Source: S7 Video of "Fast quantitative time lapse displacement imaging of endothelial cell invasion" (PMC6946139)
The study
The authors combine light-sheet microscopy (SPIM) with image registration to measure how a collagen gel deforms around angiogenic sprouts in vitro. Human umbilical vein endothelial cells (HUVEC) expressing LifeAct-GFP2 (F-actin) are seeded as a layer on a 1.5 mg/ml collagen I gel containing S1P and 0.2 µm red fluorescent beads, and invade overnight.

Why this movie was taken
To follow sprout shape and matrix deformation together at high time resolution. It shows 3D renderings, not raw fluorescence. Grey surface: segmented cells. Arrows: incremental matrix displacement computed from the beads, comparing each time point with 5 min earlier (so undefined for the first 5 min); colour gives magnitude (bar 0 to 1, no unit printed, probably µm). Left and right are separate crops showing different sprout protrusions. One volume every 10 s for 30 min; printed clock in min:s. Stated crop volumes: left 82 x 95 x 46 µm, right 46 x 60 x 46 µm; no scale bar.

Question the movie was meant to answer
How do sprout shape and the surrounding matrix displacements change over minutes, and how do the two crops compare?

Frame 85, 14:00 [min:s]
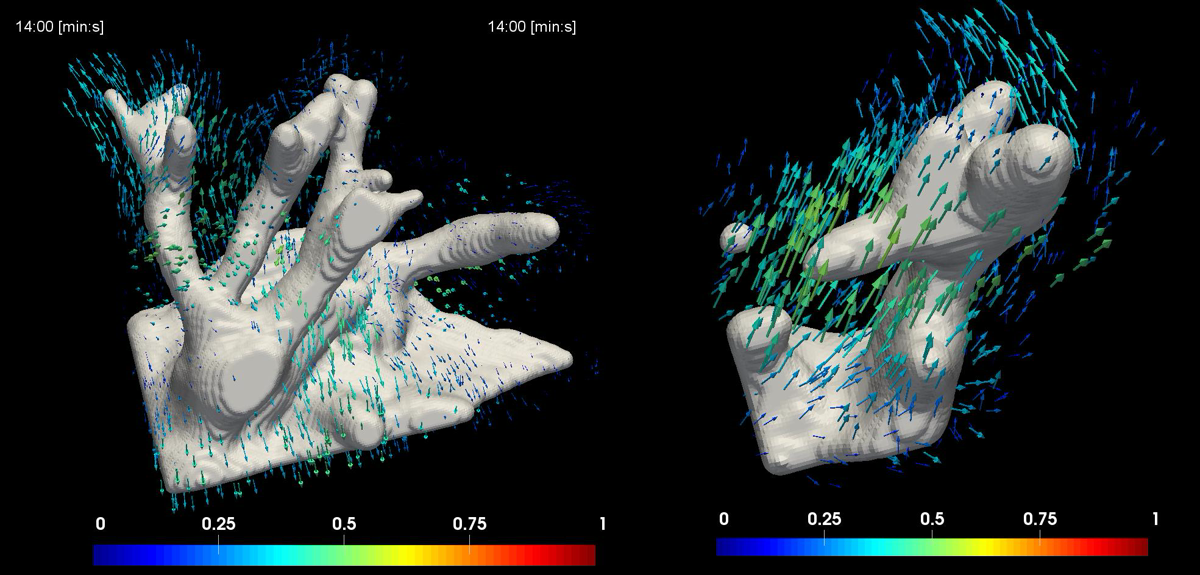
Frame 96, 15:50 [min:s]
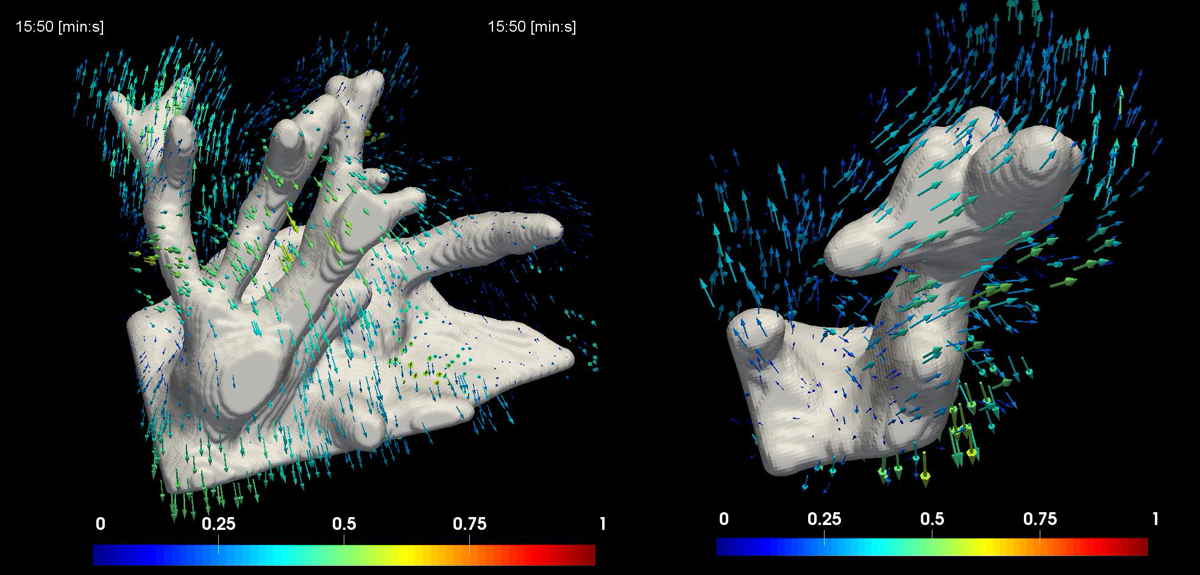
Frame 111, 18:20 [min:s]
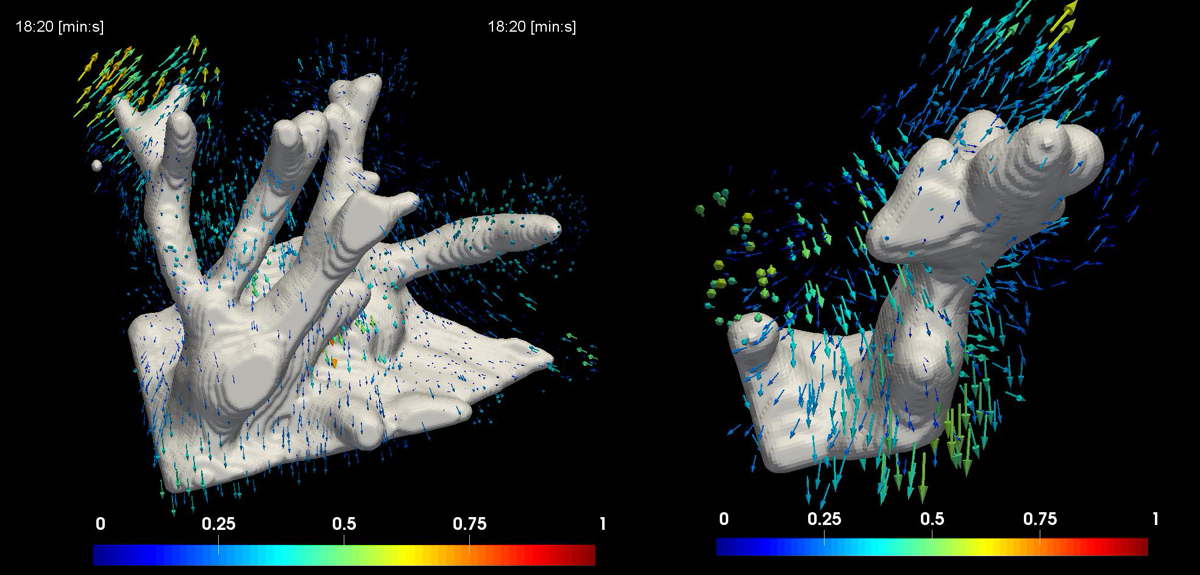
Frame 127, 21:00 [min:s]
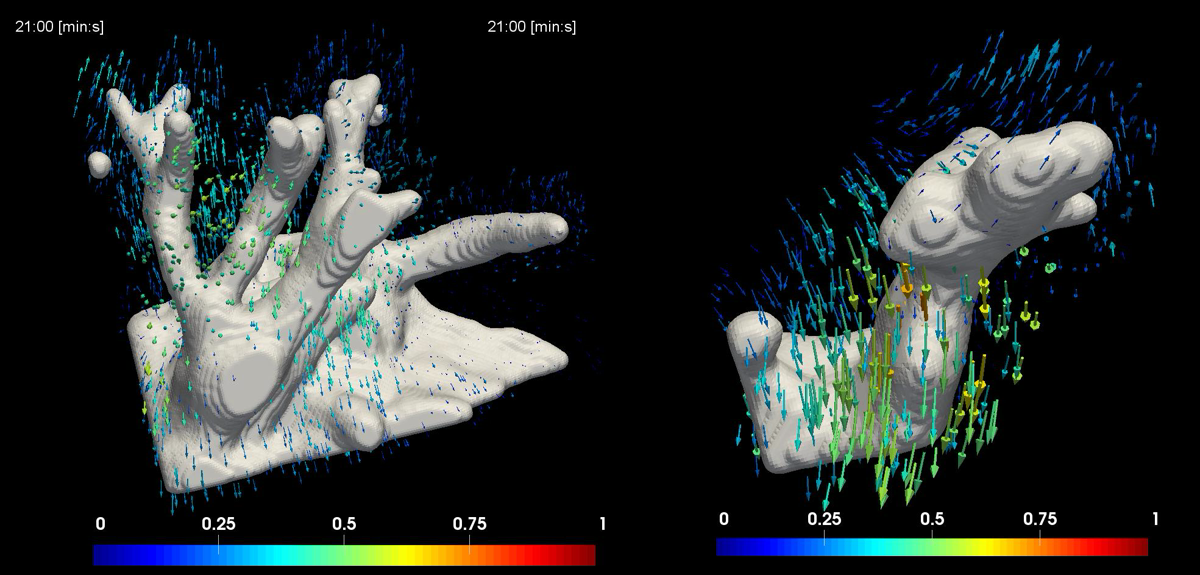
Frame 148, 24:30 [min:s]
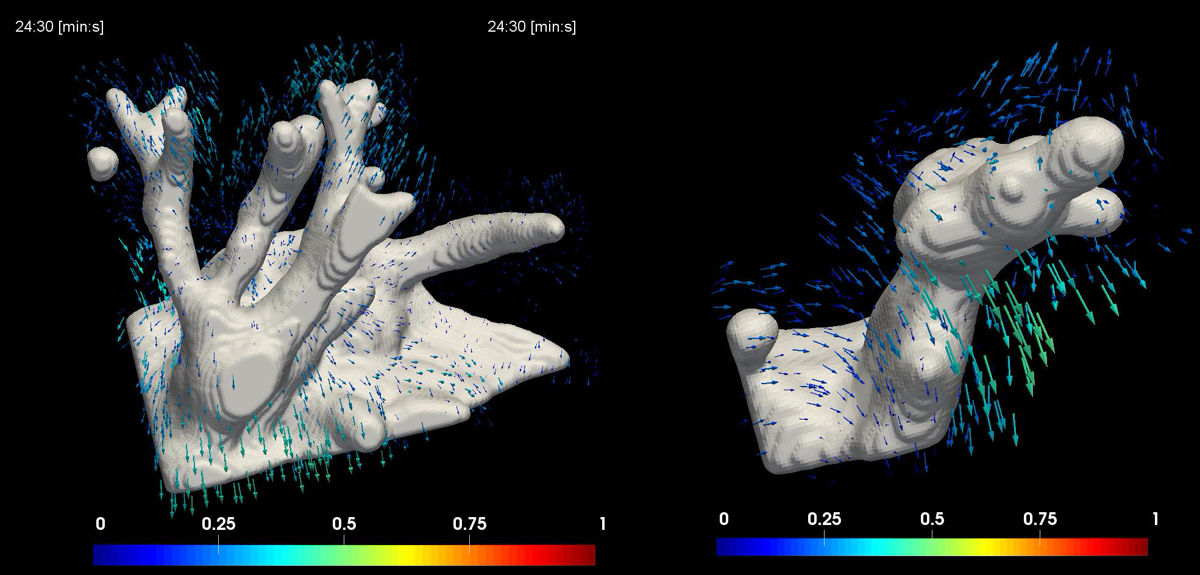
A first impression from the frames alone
Final loss of the low arm may coincide with the main downward release of collagen. The arm is still pointed at 17:50-18:40 and is a rounded shoulder by 19:30. Downward displacement below it rises over the same interval. If the fall at 23:40-24:30 is the end of the 5-min window, the underlying motion dates to about 18:40-19:30. By inference, the last rounding of the arm and the matrix release would be one event, such as detachment of a final adhesion. That weakens the summary's statement that shape and matrix motion are not in step: much of the mismatch could come from the lag.

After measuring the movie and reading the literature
Gel shift comes after most arm withdrawal
In the one sprout shown, the gel around its base probably shifted quickly by a small amount at about 19 minutes, but by then the arm had already done most of its pulling back, so the movie does not show that losing the arm and the gel shift were one event.

The first reader proposed that the last rounding of a withdrawing arm and a downward release of collagen are one event near 18:40-19:30, hidden by the 5-minute window behind every arrow. The decisive test, short-lag bead velocity beside this arm, cannot be run: the movie holds no raw beads and no adhesion marker. Everything below concerns one arm of one sprout.

The arm does not wait until 18:40. About 70% of its projected withdrawal is over by 18:00, and only 1-8% falls in 18:30-19:30, whichever mask filter is used. Close-ups every 10 s show a wedge blunting slowly, with more rounding at 20:00 and 24:00. There is no discrete moment of loss in the claimed minute.

The gel signal is firmer. Arrow magnitude under the arm, along the stalk and over the base rises at about 19:00, stays high, and drops near 23:50-24:00. Rise and fall are both found in 13 of 19 lower-right tiles, in 0-2 of 19 when the windows are centred at 7-17 min, and in 5 of 31 tiles of the left crop, about its false-alarm rate; an injected box of this kind is found in 121 of 124 trials. That is what one quick displacement would leave in a trailing difference. Against it: lags from 4 to 6 min fit nearly as well, the vector test found nothing, and new motion cannot be separated from old motion leaving the window. Downward arrows also exist already at lower right by 14:50 and under the arm by about 17:00, so the reversal starts near the base during fast withdrawal.

The lag argument is sound in principle: in S9, 1-min bead motion peaks at 14-16.5 min and 5-min motion at 17.3 min. In this arm, same-window tip change tracks signed gel displacement after 13 min (r=0.71) better than tip speed (0.22), but a shift null over the whole record gives p=0.31. The authors evidently compare shape and gel over one window in Fig 3a, with correlation 0.667, so the mismatch belongs to watching by eye.

Detachment is untested. Arrow direction does not distinguish pulling from letting go, and the authors conclude contraction for S9. Relaxation of collagen after detachment is known in cancer cells (PMC9098560).

Verdict: the gel step is likely real and is plotted, undiscussed, in Fig 3a; that it is the arm's final loss fails on timing.

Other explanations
1. One event: final adhesion loss, arm rounding and gel release (about 10%). For: quick gel change in the same minute as slight blunting. Against: 1-8% of tip travel then; tip and width change more at 20:00 and 24:00; gel already moving down from 15-17 min.
2. Change at the base or stalk not caused by the arm, e.g. the cell layer easing its upward pull (about 40%). For: downward arrows start at the lower right of the base and are strongest around the stalk. Against: no absolute displacement or raw image to test it.
3. Window effect: the upward motion of 12:30-14:00 leaves the window at 17:30-19:00 and separate opposite motion appears near 24:00 (about 20%). For: a 5-min difference cannot separate these; fall larger than rise; lag match broad at 4-6 min; vector test negative. Against: the pairing is widespread only around 18-20 min and in the lower right.
4. Registration jitter or drift (about 10%). For: single-frame out-of-plane flashes at frames 103, 114, 122, 139, one of them at 18:50; 4 of 9 top tiles also pair. Against: plateau lasts about 5 min; left crop at false-alarm level.
5. Fast withdrawal and the base shift are both contraction towards the base, not release (about 20%). For: authors conclude this for S9; S5 Fig says direction alone cannot tell. Against: not tested for this sprout.

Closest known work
PMC6946139 (source, opened): same sprout plotted as rms over time; retraction in another sprout goes with increased displacement, read as contraction; no release event is named. Nearest outside paper, PMC9098560 (opened at passages): cancer cells in 3D collagen at 10-min lag, fibres relax at the rear after detachment. Same: gel relaxing as a cell part lets go. Differs: cell type, no endothelial sprout, coarser time. PMC7345655 (opened at passages): HUVEC in collagen, alternating pull and relaxation between cells; no single-arm timing. PMC4643399 and PMC11711618 (search abstract openings only). Left as new: only the timing of one gel step relative to one arm.

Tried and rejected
Minimum-curvature recovery of bead position from 5-min differences oscillated with the smoothing and gave no stable peak at 18:50. Vector-field step test: r about 0.1 near 18:50; dense arrows merge and it had no positive control, but it counts against a clean step. Arm shape-change (XOR) rate is inflated where arrows cover the arm. Signed displacement from separate arrows is noisy in crowded regions. Circular-shift null for arm-gel correlation, p=0.31: not significant. S9 region 'tip1' loses its signal; 'tip2' was used.

